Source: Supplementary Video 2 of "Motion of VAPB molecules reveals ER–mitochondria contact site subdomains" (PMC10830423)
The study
The authors combine electron microscopy with high-speed tracking of single molecules in living COS7 cells to study contact sites between the endoplasmic reticulum (ER) and mitochondria. VAPB is an ER membrane protein already known to bind partners on mitochondria and other organelles.

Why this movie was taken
It illustrates the imaging, localization and tracking method in the thin periphery of one representative cell. Cyan is the ER (mEmerald-KDEL), magenta is mitochondria (mitoRFP), and yellow is single VAPB molecules, tagged with HaloTag and sparsely labelled with photoactivatable dye PA-JF646, or their computed trajectories. No drug treatment is mentioned. It is a single panel of widefield images, with layers not all shown at once: the first frame shows only ER, and trajectories are drawn at the end. Exposures were 5 ms at about 95 frames per second; the printed clock reads 0.000 s in the first frame and 6.545 s in the last. The scale bar is unlabelled (about 5 µm if the full 20.48 µm field is shown).

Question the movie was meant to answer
How do individual VAPB molecules move, and where do they go relative to the ER and mitochondria?

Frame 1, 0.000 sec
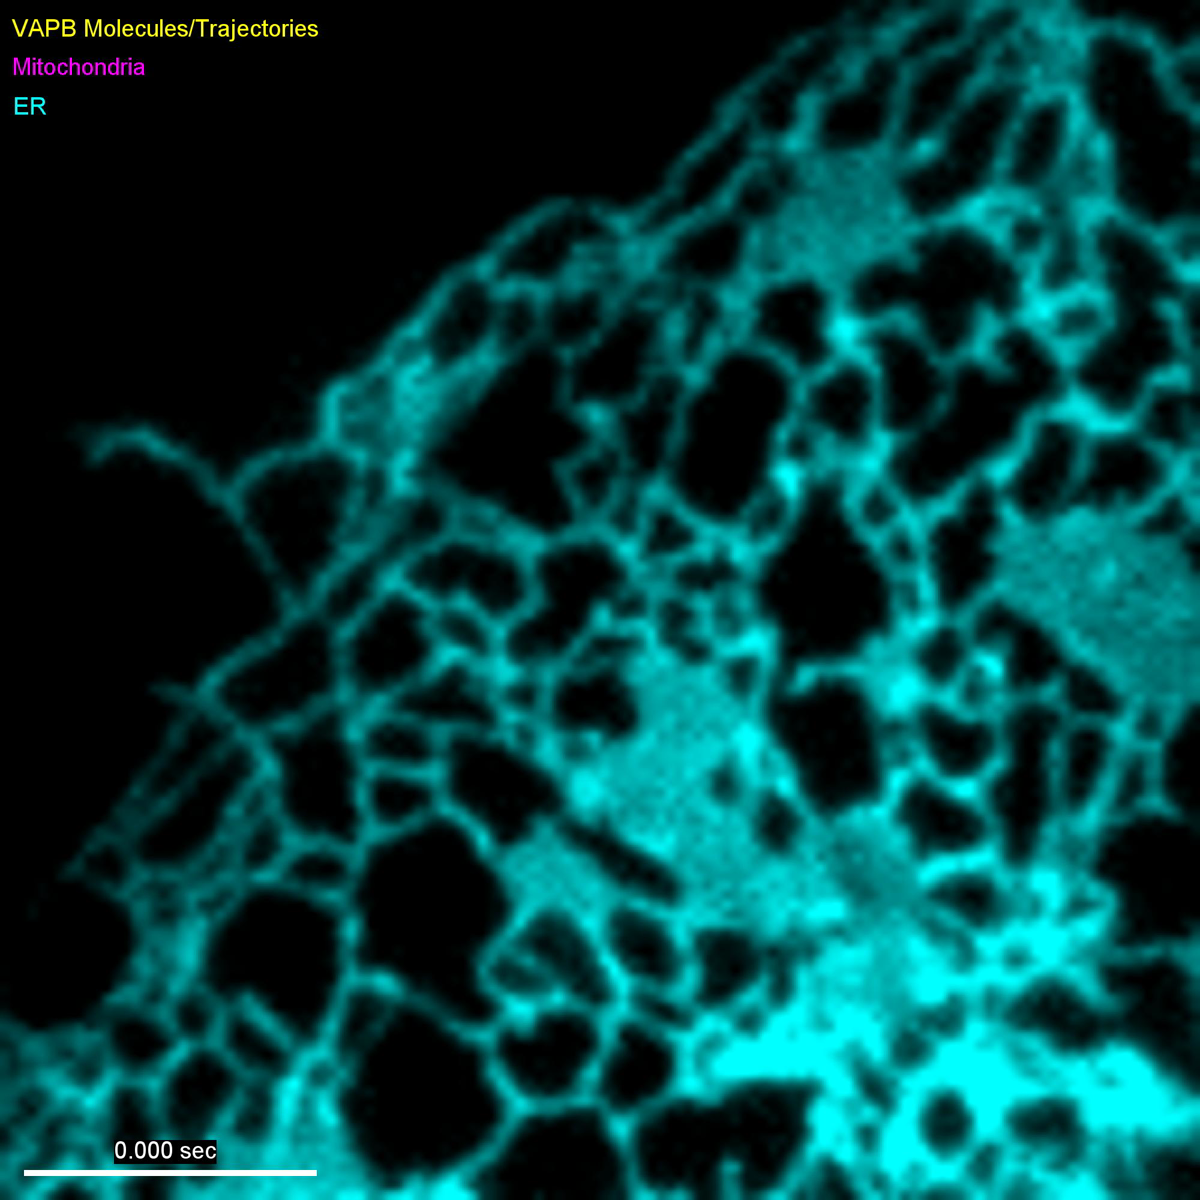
The ER of this COS7 cell spreads through the thin periphery as one membrane network, the surface on which VAPB must travel. The KDEL reporter fills the ER lumen and shows narrow tubules meeting at junctions and enclosing polygons of cytoplasm. Broader patches interrupt the mesh; these are probably flat sheets, or tubule matrices too dense for widefield imaging to separate. Signal rises toward the cell interior, where the cell is probably thicker and the ER more crowded. Tubules reach the cell margin, and a few appear to end freely there.

From other work, VAPB is anchored in the ER membrane by its tail, and its cytosolic part binds partners, many through FFAT motifs. PTPIP51 on the mitochondrial outer membrane is one such partner, though in cells its coiled-coil domain mattered more than its FFAT motif (PMC9473665). This binding bridges the two organelles across a narrow gap, supporting lipid and calcium exchange. An unbound molecule should diffuse along tubules and across sheets, whereas one engaging a partner should slow or linger. Sparse labelling and millisecond exposures will test where each occurs.

For now, the network looks continuous and well spread, with no obvious fragmentation or swelling. Neither mitochondria nor VAPB is displayed, so contact sites cannot yet be placed; some elongated gaps in the ER may hold mitochondria, but that is a guess.

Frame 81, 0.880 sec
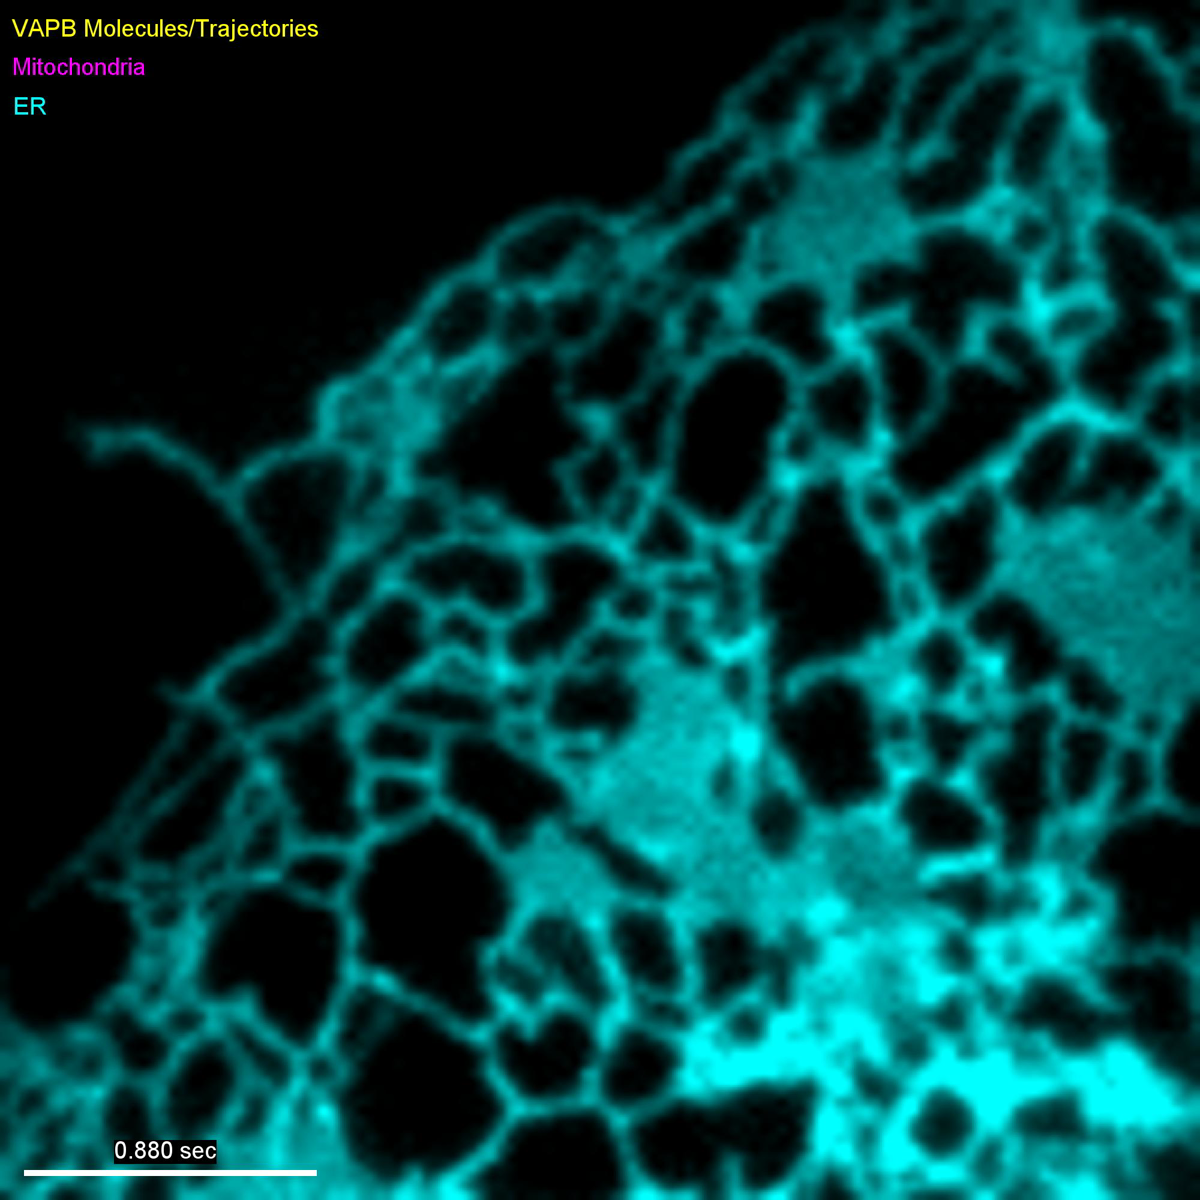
The ER keeps its overall plan for almost a second while its tubules shift and flex locally. The broad patches and the free-ending tubule at the cell margin stay in place, as do most large polygons. In the denser mesh between two patches, one polygon stays open for the first half second or so. Its walls then close in, and by 0.880 s finer strands partly divide it. Nearby junctions and tubules also shift, and some strands change curvature.

Likely causes are membrane fluctuations, sliding junctions, and pulling by motors or growing microtubules, as known from other work. Here a new tubule connection cannot be distinguished from an existing one moving into view.

This matters for VAPB because its supporting membrane is moving. A molecule held at a contact could still be carried along with the ER, so its path must be read against the ER at that moment. Neither VAPB nor mitochondria is displayed yet, so this remodelling cannot be tied to contact sites.

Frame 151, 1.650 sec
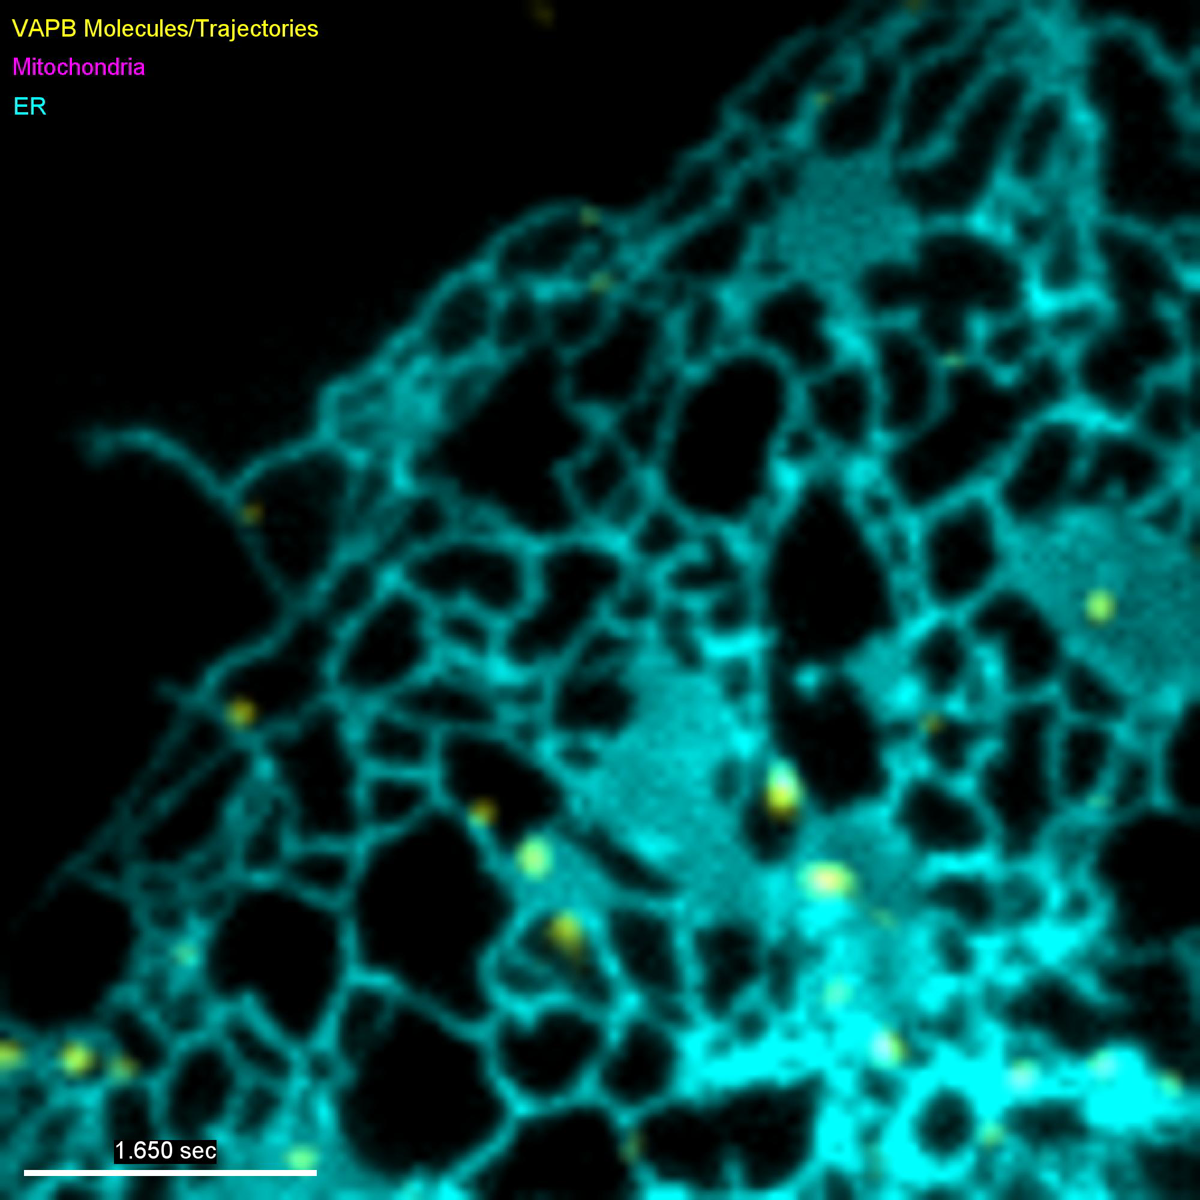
VAPB molecules now appear one by one across this ER, occupying thin marginal tubules, junctions and the broad patches alike. Their sudden appearance at 1.10 s is the VAPB layer being switched on, not recruitment. Nearly nine in ten spots lie on or against ER membrane, as expected for a tail-anchored protein, and only the few activated copies are seen.

Most positions change within about 0.13 s, which fits rapid diffusion in the membrane, although bleaching and new activation also contribute and individual identities cannot be followed at this spacing. In contrast, a few places keep VAPB signal through many exposures. The ER wall beside a small gap near the central patch carries it almost throughout from 1.10 to 1.65 s, and a spot at the neck of ER above a polygon in the lower mesh stays within about 0.1 µm in nearly every exposure from about 1.36 s. A freely diffusing molecule would be expected to wander much farther, so one molecule may be held at each place, or several may be visiting in turn; without mitochondria displayed, a contact site is only a guess.

Meanwhile, a short tubule between two large gaps next to that wall shortens to a bright blunt end, probably retracting.

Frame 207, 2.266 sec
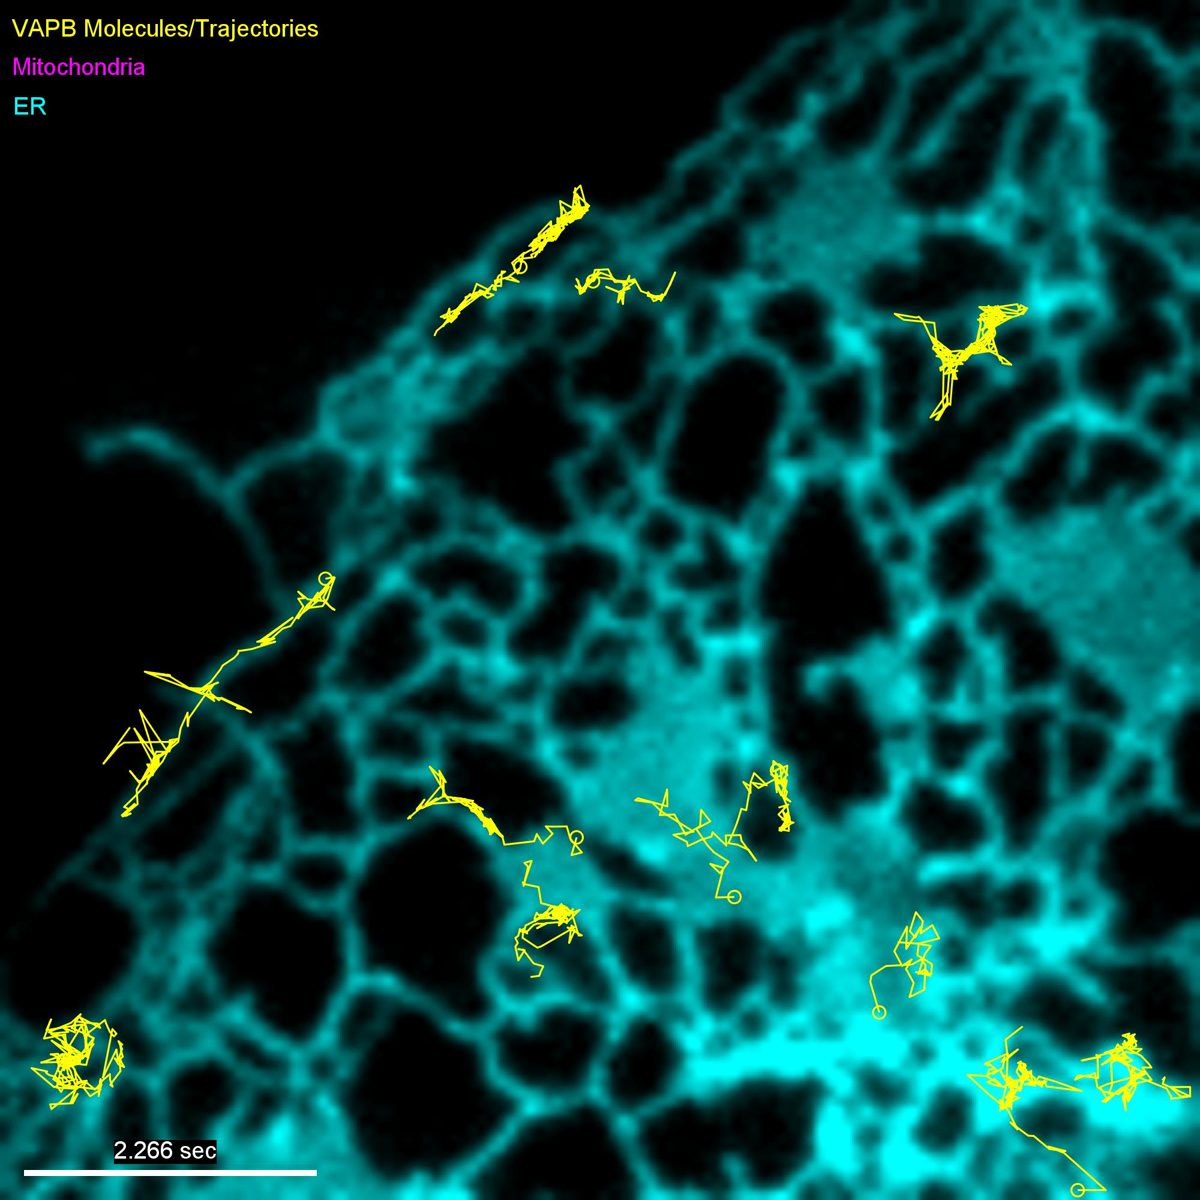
VAPB molecules diffuse along the ER, and its shape channels their motion. The computed paths now replace the raw spots, linking each molecule's accumulated positions. At the cell margin they form narrow lines several micrometres long, with repeated reversals and side excursions that match branching tubules. Near the upper patch, one path enters all three arms of a junction. Across the broader patches, paths wander in two dimensions. Such back-and-forth motion suggests membrane diffusion rather than directed transport, though short excursions off the ER may reflect localization error or tubule movement.

The two places that kept VAPB signal now differ in scale. In the lower mesh, a path packs into a knot about 0.35 µm wide where raw spots recurred until at least 2.18 s, with a small loop beside it. Along the wall of the small central gap, a molecule shuttles over about 1.2 µm, so it stays local without being fixed, while a second molecule is tracked in the patch. Dense path segments alone cannot prove binding, since narrow tubules force revisits, and mitochondria remain undisplayed.

The ER barely changes overall, but the blunt tubule nearby begins to curl into a hook, probably bending by fluctuation or motor forces.

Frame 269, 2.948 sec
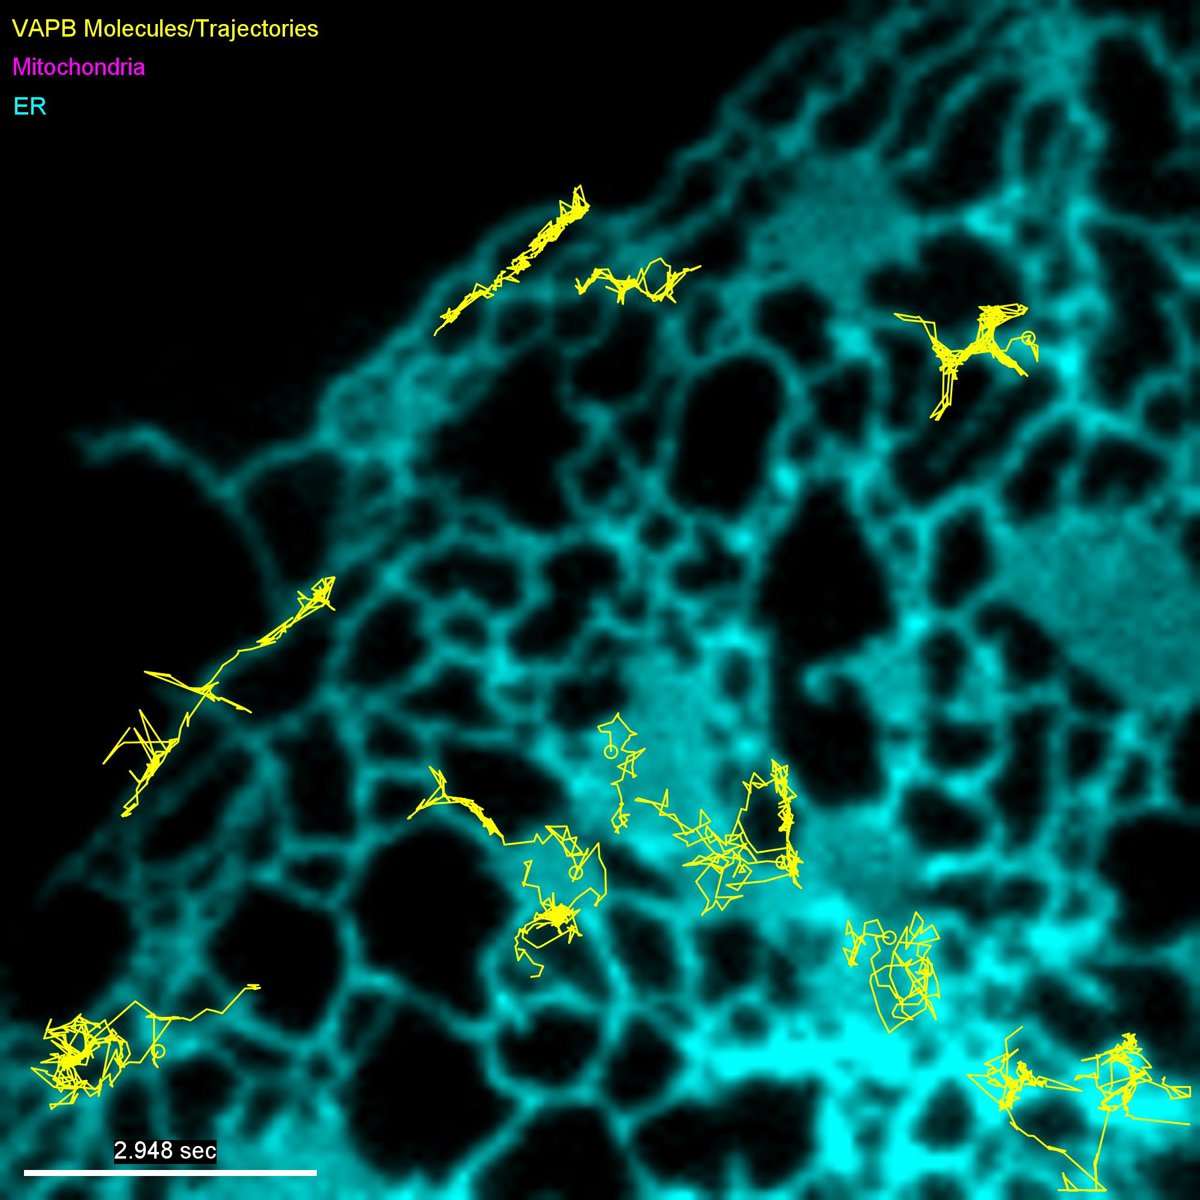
VAPB keeps exploring the ER by rapid membrane diffusion, and one molecule leaves the tight knot in the lower mesh. Its path keeps revisiting the knot, which grows to about 0.5 by 0.4 µm, until roughly 2.8 s. It then slips out and by 2.926 s is more than 1 µm away in the adjoining broad membrane, within about 0.1 s. Release from a partner would look like this, but so would escape from a small ER pocket.

Near the lower margin, two molecules behave differently at the same moment. One runs about 1.3 µm along a neighbouring tubule between 2.53 and 2.60 s and soon loses its marker. That is far faster than typical motor-driven transport, so a run of diffusive steps is likelier, although a linking error is possible. The other stays in a compact area about 1-1.5 µm wide until about 2.8 s, then crosses to the next junction.

In the central patch, one path spreads through the membrane and reaches the wall around the small gap, while another starts by about 2.5 s, probably from fresh dye activation. At the upper junction, a gap about 0.5 µm wide beside one arm fills with ER by about 2.7 s, and a molecule that had stayed near that arm moves out across the newly covered area at about 2.9 s. Local ER movement thus gives VAPB new surface to explore, even though the overall plan hardly changes.

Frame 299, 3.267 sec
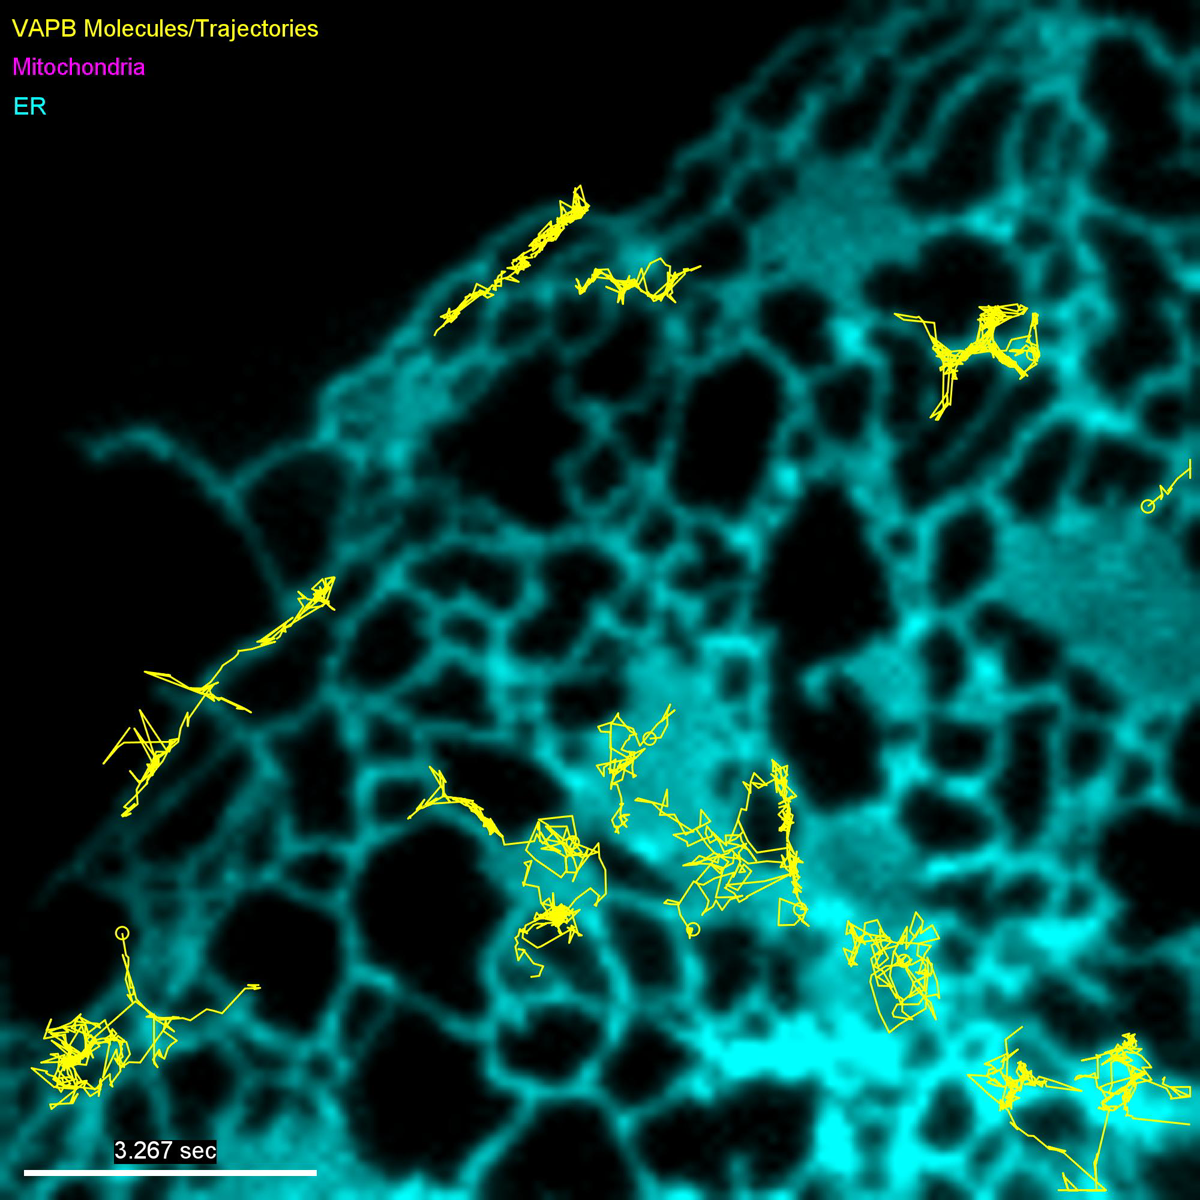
VAPB samples the ER by diffusion, turning into new branches as it meets junctions. Near the lower margin, the molecule that had left the compact area moves off along a branch at the edge of the dense mesh by 3.124 s, about 1.8 µm from where it was at 2.948 s if the bar is 5 µm. It comes back toward the junction by 3.190 s and is out along the same branch again at 3.267 s, which supports random exploration over directed transport. At the upper junction, another molecule's path now closes a small loop between two arms. ER signal fills the area inside it, so the molecule is probably crossing a small sheet or dense patch of tubules; this favours local diffusion over stable binding there.

The tracks beside the small central gap include at least two molecules. One heads out below the central patch while the other slips along the wall toward the next patch, so the dense trail there partly reflects overlapping visits. In the dense ER just beyond that smooth patch, a molecule stays within roughly 1 µm, possibly confined by ER geometry alone. The ER layout hardly changes, and mitochondria remain undisplayed.

